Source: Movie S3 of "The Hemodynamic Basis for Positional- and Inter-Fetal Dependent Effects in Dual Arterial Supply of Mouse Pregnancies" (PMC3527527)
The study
The authors use MRI, fluorescence imaging and surgical artery ligation in pregnant mice to examine how maternal blood reaches the placentas along each uterine horn.

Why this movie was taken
To see arterial supply with one of the horn's two feeding arteries tied off. An anaesthetised ICR mouse at embryonic day 17.5 has its uterine horn exposed and is imaged under a fluorescence stereo microscope, with FITC-dextran (500 kDa) injected through a tail-vein catheter. Single greyscale view; brighter means more FITC fluorescence, reporting labelled maternal blood. Printed labels mark the ovarian artery, ligated uterine artery and uterine horn. Methods give 1200 frames/min for 0.5 min, 50 ms exposure; no clock or scale bar is seen, and the file's playback timing is uncertain.

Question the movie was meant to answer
With one artery tied, does labelled blood enter the horn's vessels, and if so where and when?

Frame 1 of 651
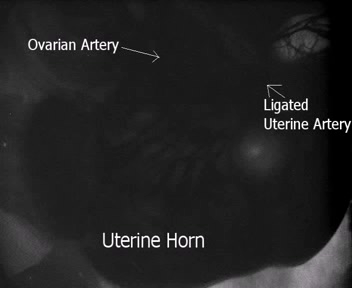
A late-pregnant uterine horn normally draws maternal blood from both ends: the ovarian artery enters near the ovary and the uterine artery near the cervix. In mice the two join in an arterial arcade along the mesometrial border, which sends radial branches to each implantation site. From there, spiral arteries and canals deliver blood to the placental labyrinth, where it passes close to fetal capillaries before returning through uterine veins. Because the arcade is continuous, either artery could in principle fill it, with the flow direction set by the pressures at the two ends.

Here the uterine artery is tied, so the experiment asks whether the ovarian artery can perfuse the horn alone, and how far and how fast. The 500 kDa FITC-dextran should stay largely within intact vessels, so its front will trace the arrival of labelled plasma rather than leakage into tissue.

No labelled blood is evident yet: neither labelled artery nor the horn shows a bright vessel. Near the ligated artery, a branching vessel network stands dark against paler tissue, probably autofluorescent fat, as expected if its haemoglobin-rich blood carries no tracer. The diffuse glow on the horn has no vessel shape and is probably background. This darkness is the pre-arrival baseline; it does not show that flow is absent.

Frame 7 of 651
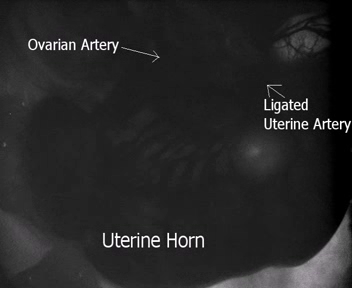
The horn is still carrying unlabelled blood, or blood with too little tracer to detect. Neither the ovarian artery nor the tied uterine artery has brightened, and the vessels near the ligature remain dark against the paler tissue. Faint alternating dark and pale streaks across the middle of the horn are slightly easier to see, but they show no advancing bright front. The dark ones may be radial vessels seen against paler tissue, though this contrast is too weak to identify them or reveal flow.

A delay is expected: FITC-dextran from the tail vein must pass through the vena cava, right heart, lungs and left heart before the aorta can deliver it to the ovarian artery. If these frames keep the recording rate, only about 0.3 s has passed, so the continued darkness says nothing yet about whether the ovarian supply can fill the horn.

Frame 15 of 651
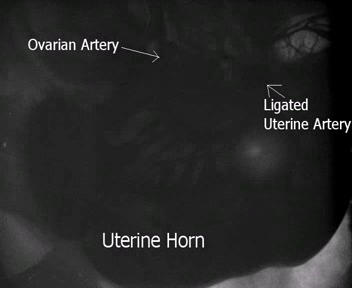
The first labelled blood is probably just reaching the mesentery, before any vessel of the horn shows it. Faint branching streaks emerge in the mesentery between the ovarian artery and the ligature and strengthen steadily, about 0.7 s into the recording if the frames keep their rate. The pattern matches neither a breath nor a contraction: the dark vessels on the pale fat beside the ligature hold their place, so the tissue is not sliding or changing outline while the mesentery brightens.

Small mesenteric branches come off the same aortic supply as the ovarian artery, so they could show tracer at nearly the same moment. Fat with many small vessels near its surface may simply cross the detection limit first.

The ovarian artery itself shows only a marginal rise and no vessel shape yet. The branching vessels near the ligature remain dark, and the horn's pale and dark streaks show no filling. The signal is still weak, so arrival needs continued brightening in the same places to be certain.

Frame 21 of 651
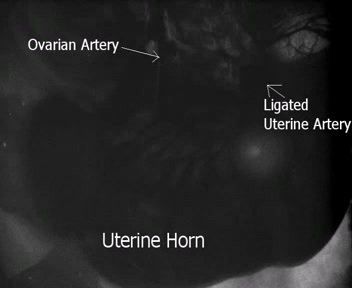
The ovarian artery is now carrying its first detectable labelled blood. A faint, thin, continuous line has emerged from the labelled artery toward the mesometrial side of the horn and strengthens over the last few frames. Its position and vessel-like shape fit FITC-dextran arriving from the aorta, about 1 s into the recording if the frames keep their rate. It becomes visible along most of its length almost together, so the frames give no flow direction.

The mesentery between this artery and the ligature brightens faster, roughly tripling its early signal, in patches that include short curved vessel segments. The pale fat beside the ligature keeps its position and its dark vessel pattern, so a breath or a shift into focus is not needed to explain either change. Tracer is therefore probably entering the ovarian artery and the small mesenteric arteries within a fraction of a second of each other.

The horn's radial streaks have not brightened and no arcade is filled, so perfusion beyond the artery is not yet shown.

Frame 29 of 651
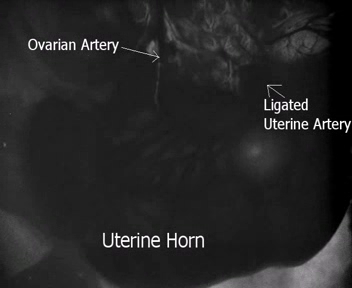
Labelled maternal blood is now clearly in the ovarian artery. The faint line leading from the artery toward the horn brightens markedly, mostly over the last few frames, and remains in place. Background tissue does not brighten with it, so an overall light change is unlikely.

The mesentery between the two arteries brightens in the same interval, and its patches now resolve into thin curved and forked lines. These are probably small vessels filling within fat, as expected if the aortic bolus reaches several branches almost together.

The labelled segment fades out short of the horn's radial streaks, which have not brightened, so tracer is not yet detectable in the arcade or placental branches. Near the ligature the thick dark vessels stay dark, but slender lines beside them and within the pale fat begin to brighten. Arteries at the tied end are thus receiving tracer too, probably from mesenteric branches or from a stump upstream of the tie. If the thick vessels are veins they would fill later anyway, so neither sign tests whether the tie blocks inflow to the horn.

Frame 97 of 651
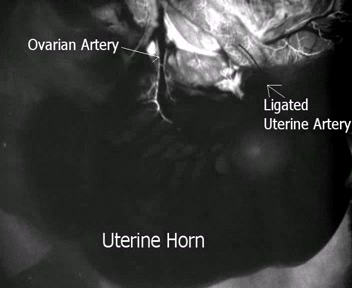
Labelled maternal blood now clearly fills the ovarian artery, so this route is open with the uterine artery tied. The artery brightens strongly, gives off side branches, and at its lower end forks and curves into the horn's mesometrial border, toward the ligated side. Most of this happens early in the interval. Later the visible tip hardly advances, with only a faint spot appearing beyond it. The artery probably dives under tissue there, though slow onward flow is also possible.

The neighbouring mesentery is in its arterial phase: fine branches fill and the fat glows, probably from capillary filling. Thick vessels beside the ovarian artery and near the ligature stay dark while slender ones next to them shine, so the dark network there is probably veins awaiting returning tracer. The bright branches near the tie may be fed upstream of it or by other arteries, so they do not show that the arcade has filled. The horn's radial streaks remain unlabelled.

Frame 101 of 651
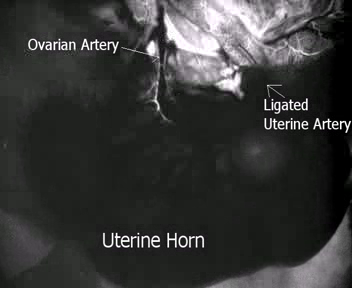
The ovarian artery remains filled with labelled blood, and the tracer has not demonstrably travelled farther into the horn. Its bright trunk and curved lower branch keep the same course. A short spur seems to show at the tip and the faint spot beyond it is not visible, but the picture is coarse just here, so neither change says anything about flow.

In between, the whole scene briefly reverts to its pre-arrival appearance, then returns. Blood cannot empty from and refill arteries, capillaries and fat together that quickly, so this is an editing or encoding break. The artery and mesentery resume at the brightness their steady rise would predict, so filling went on normally and little or no time seems to be missing.

The mesentery stays in its arterial phase: fine branches and fat glow while the thick vessels, probably veins, remain dark, so venous return is not yet detectable. The horn's radial streaks are fainter rather than filled, and placental perfusion remains unshown.

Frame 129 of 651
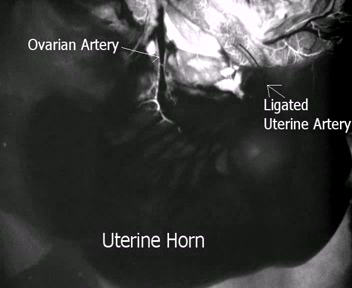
The ovarian artery is still delivering labelled blood, and the supply probably continues a short way past its curved lower branch toward the ligated side. The spot beyond the tip stays in place and brightens slowly, in line with the artery, so it is probably the same vessel resurfacing from under tissue. It does not move on, so no front is travelling along an arcade.

On the far side of the ligature a separate thin vessel begins to fill. It leaves the lower edge of the mesenteric fat beside the tie, whose small arteries are already bright, and is visible only over its first stretch. It therefore draws on the mesenteric side, with no labelled link to the horn's arcade.

The mesentery brightens gradually, as expected while tracer keeps entering small vessels and capillaries. The thick trunk beside the ovarian artery and those near the tie remain dark, so venous return is still not evident.

The horn's radial streaks regain contrast, mostly as the picture recovers detail after the break. The pale bands are broad, with dark lines between them, and were there before any tracer, so they look like tissue between unlabelled vessels. Placental perfusion remains unshown.

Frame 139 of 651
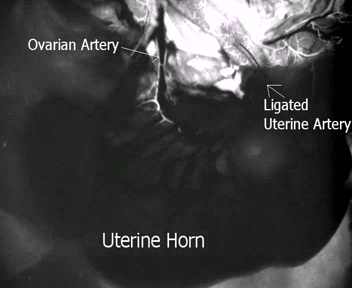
The ovarian artery keeps delivering labelled blood, but its visible supply to the horn is almost unchanged. The trunk and the curved lower branch hold their course, and the isolated spot beyond its tip strengthens slightly in place. Farther toward the ligated side a hint of a short streak appears in line with it, too faint to call a filled vessel.

The clearest gain is beyond the tie, where the thin vessel leaving the mesenteric fat becomes brighter and visible farther down toward the horn. It is brightest near the fat and fades away from it, so it is filling from the mesenteric side and not from the horn. This is arterial blood reaching the tied end by a route other than the visible arcade.

The mesentery stays in its arterial phase, with bright fine branches beside thick dark trunks, probably veins. Only about half a second may have passed, so absent venous return is unsurprising. The pale bands between the horn's radial streaks shift slightly in contrast without any vessel lighting up, and placental perfusion remains unshown.

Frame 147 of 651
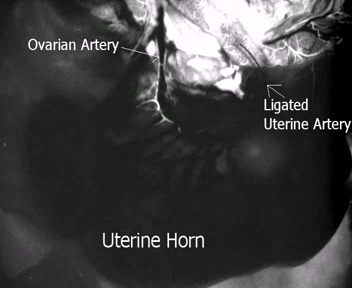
The ovarian supply may now be reaching slightly farther along the horn's mesometrial border. Beyond the isolated spot, toward the ligated side, a very faint short streak gradually becomes easier to see. It lies roughly in line with the artery and the spot, so it could be the next stretch of the arcade surfacing as labelled blood builds up in it. It barely exceeds the picture noise and does not move forward, and a dark gap separates it from the spot, so it is a candidate for onward filling rather than a proven front.

The artery's trunk, curved branch and fork otherwise hold their course. Beyond the tie the thin vessel from the mesenteric fat strengthens a little more and still fades toward the horn, so it shows slow filling from the mesenteric side and no sign of the arcade filling back to the ligature. The thick dark trunks, probably veins, still show no returning tracer, and no radial vessel or placental bed has lit up.

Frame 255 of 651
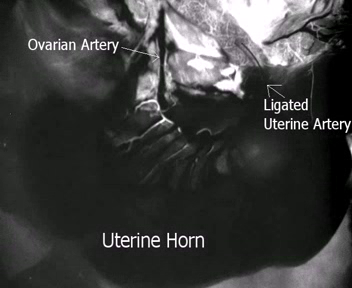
Maternal blood from the ovarian artery is now entering the horn's own vessels, so this route can supply at least part of the horn with the uterine artery tied. The branch at the artery's fork fills outward over the horn wall, its base first and its far end several seconds later. Beyond the isolated spot the faint streak becomes a clear curved vessel, confirming my tentative reading of onward filling. Fine radial lines also light up along the edges of the horn's pale bands, nearer the ovary first, and they are still strengthening, which fits slow delivery downstream. The pale bands predate the tracer and stay distinct from these lines, so they are probably tissue and the dark bands beside them unlabelled veins.

Upstream, the mesenteric fat between the two arteries passes its peak and dims by nearly a fifth, while the branches near the tie peak slightly later. The first arterial bolus is probably moving on from these capillary beds. The thick trunks stay dark, without evident venous return. Beyond the tie, the thin vessel fills steadily from the mesenteric fat down to its foot and starts before the arcade vessel, so arcade flow cannot be its source. Deeper placental filling remains unshown.

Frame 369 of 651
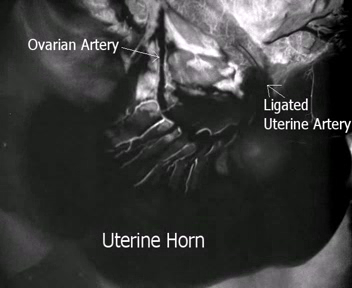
The ovarian artery is now supplying a wider part of the horn's vessel tree, and labelled blood is tracking along the mesometrial border toward the tied end. The curved arcade vessel, previously ending shortly past its arch, gradually lengthens toward the ligature, each stretch reaching half its brightness after the one nearer the ovary. Radial branches along its course become longer, sharper lines over the horn wall. The gain is steady through the interval, which supports outward flow through the arcade, slowed as the stream divides into many branches.

The tied end shows tracer that this front does not explain. A short vessel segment beside the ligature lights up before the arcade next to it. Beyond the tie, the thin vessel from the mesenteric fat fills to its foot, and faint pieces of a second vessel along the horn appear, well away from the lit arcade. Some blood is therefore probably entering there by a collateral or a leak past the tie.

Upstream, the mesenteric fat dims while the horn's vessels gain contrast, so a uniform light change cannot explain both; the first bolus is probably leaving the mesentery. The thick trunks stay dark, with no detectable venous return. The radial lines fade out within the horn wall, so placental filling remains unshown.

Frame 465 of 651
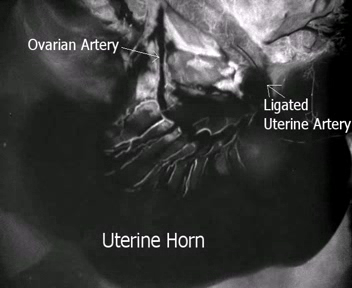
The ovarian artery's territory is still spreading toward the tied end, now recruiting radial branches that were unlabelled before. The lit stretch of arcade reaches close to the ligature as faint segments, and a new group of radial lines appears along it, after those nearer the ovary had already filled. This order supports flow along the arcade from the ovarian end, although the last segments are too faint to follow unbroken. The new branches gain most in the later part of the interval and are still rising, so filling is slow but has not stalled.

Several radial lines now run as pairs along dark bands. The second line of a pair lights later than the first and begins near the arcade, lengthening outward, so both members carry blood away from the arcade. That fits small arteries beside still-unlabelled veins. The thick trunks also stay dark, so venous return remains undetected.

Beyond the tie, the vessel along the horn becomes visible over a longer stretch. Its part farther from the ligature is ahead of the part nearer it, so it is being filled from the side away from the arcade, probably by a collateral. Radial lines still fade within the wall, leaving placental filling unshown.

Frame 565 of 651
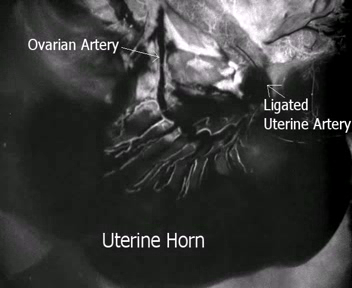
The ovarian artery keeps filling the horn, mainly in branches recently reached. Toward the tied end, the newly recruited radial branches more than double in brightness and lengthen over the wall, steadily and without a pause. Near the ovary, the first branches filled dim by about a sixth and look a little thinner, so the peak of the bolus has probably moved downstream, though bleaching may contribute. A small branch above the arcade's arch is visible but has already levelled off.

More radial lines now run as pairs, some meeting at their far ends around a dark band. The later line of each pair keeps extending outward from its arcade end, whereas venous return hugging a vein wall should advance from the far end toward the arcade. They are therefore probably arteries flanking veins. The thick trunks remain dark, so venous return is not established.

Beyond the tie, the vessel along the horn extends toward the ligature, narrowing the gap to the arcade without a visible join. Its leading end moves toward the lit arcade, so the two territories are approaching each other from opposite sides. Most of the horn wall stays dark, and placental filling remains unshown.

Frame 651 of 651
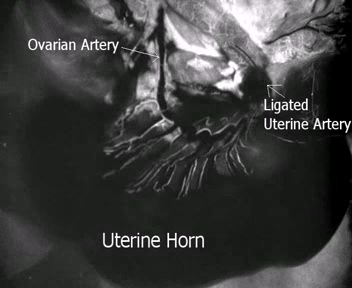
The branches beside the tied end go on filling until the movie stops. The outermost radial lines there lengthen and brighten, and a thin branch that was faint before curves clearly away from the lit radial vessels and fades into a diffuse glow on the wall. These gains continue throughout the interval, so the territory had not reached a plateau. The glow was present earlier and hardly changes, so it does not show placental filling.

Fine lines just below the ligature also strengthen. Mesenteric tissue at the ligature brightens toward the same place, so ovarian blood through the arcade and a local supply at the tie could both be feeding them.

Beyond the tie, the vessel along the horn becomes traceable slightly closer to the ligature, without a clear join with the arcade. It has been filling from its far side, so it is probably collateral rather than late arcade flow. The thick trunks remain dark, so venous return is undetected when the movie ends.

Overall, labelled blood entered with the uterine artery tied, filling the ovarian side first and later branches toward the ligature. That order supports ovarian supply through the arcade over most of the lit row; the stretch at the tie is less certain. Most of the wall stays dark, so whole-horn and placental perfusion remain unproven.

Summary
A mouse uterine horn is fed from both ends by ovarian and uterine arteries; in the rat the two join in a loop and inflow is normally from both sides (PMC8409555). Here the uterine artery is tied. If each frame lasts 50 ms, times are approximate; the break near frame 99 replaces only a frame or two and does not shift them.

Labelled blood showed first in the mesentery, by about frame 15 (0.7 s), then in the ovarian artery by frame 21 (1 s), and clearly filled both by frame 97 (4.8 s). From about frame 115 (6 s) a thin vessel beyond the tie filled from the mesenteric fat. Between frames 147 and 255 (7–13 s) blood entered the horn's branches and the arcade. By frame 369 (18 s) the lit arcade had lengthened toward the tie, and by frame 465 (23 s) new radial branches there had joined. Those near the tie were still brightening at frame 651 (about 32 s), while the first ones filled had begun to dim. Tissue beside the ovarian artery stayed bright to the end, so tracer was retained or still arriving there. Thick trunks, probably veins, stayed dark.

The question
The movie answers the question partly. Labelled blood clearly does enter the horn's vessels with one artery tied: they are unlabelled at frames 1 and 29, only the ovarian artery and its first branches are filled at frame 129, and the arcade and radial branches are lit at frame 369. Branches near the ovarian artery fill first and those near the tie later (frames 465–651), and successive stretches of arcade fill in that order, which supports supply from the ovarian end. The vessels right at the tie are less certain, because tracer also reaches that region from the mesentery and from beyond the tie.

The paper's other two movies allow a rough comparison, one animal each and assuming the same frame rate. In the intact horn the radial row fills within about 2 s of the ovarian artery, and the wall away from the mesentery is lit by about 4 s. With the ovarian artery tied, the uterine artery fills the radial row to the ovarian end in about 4 s. Here the first radial branches take about 6 s and the row is still filling after 30 s, so ovarian supply alone looks slow in this animal. Most of the horn wall stays dark, and placental perfusion is not shown. The movie files do appear to be swapped, since the file named Movie S2 is labelled as the ligated ovarian artery.

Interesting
1. The thick trunks beside the ovarian artery and near the tie never brighten, although tracer reaches fine mesenteric vessels early. The matching trunks stay almost as dark in the intact horn, where the wall fills well, so the darkness cannot be put down to the ligation or to poor perfusion. Haemoglobin may hide the tracer, or returning tracer may be too dilute in this time. I am fairly confident they are veins, less so of the cause. Longer recording with a vein marker would test this.

2. Vessels beyond the tie fill independently of the arcade. One runs down from the mesenteric fat and starts before the arcade lights; another, along the horn, fills from its far side toward the ligature. A mesenteric, cervical or vaginal collateral, or a leak past the tie, would fit better than late arcade flow. In rats, some ligated horns failed to remodel, which was attributed to incomplete ligation or blood rerouted through arcuate arteries (PMC8409555). I am fairly confident that the arcade is not the source, less so of which route is. Clamping the ovarian artery before injection, or vascular casting, would separate these.

3. Radial vessels run as pairs along dark bands, some meeting at their far ends. The second line of a pair fills seconds after the first but also from its arcade end outward, and in the intact horn paired lines fill in the early arterial phase. They are therefore probably arteries flanking a vein, which might allow exchange between them. My confidence is moderate to high. Smooth-muscle actin staining and line-scan imaging of flow direction would settle it.

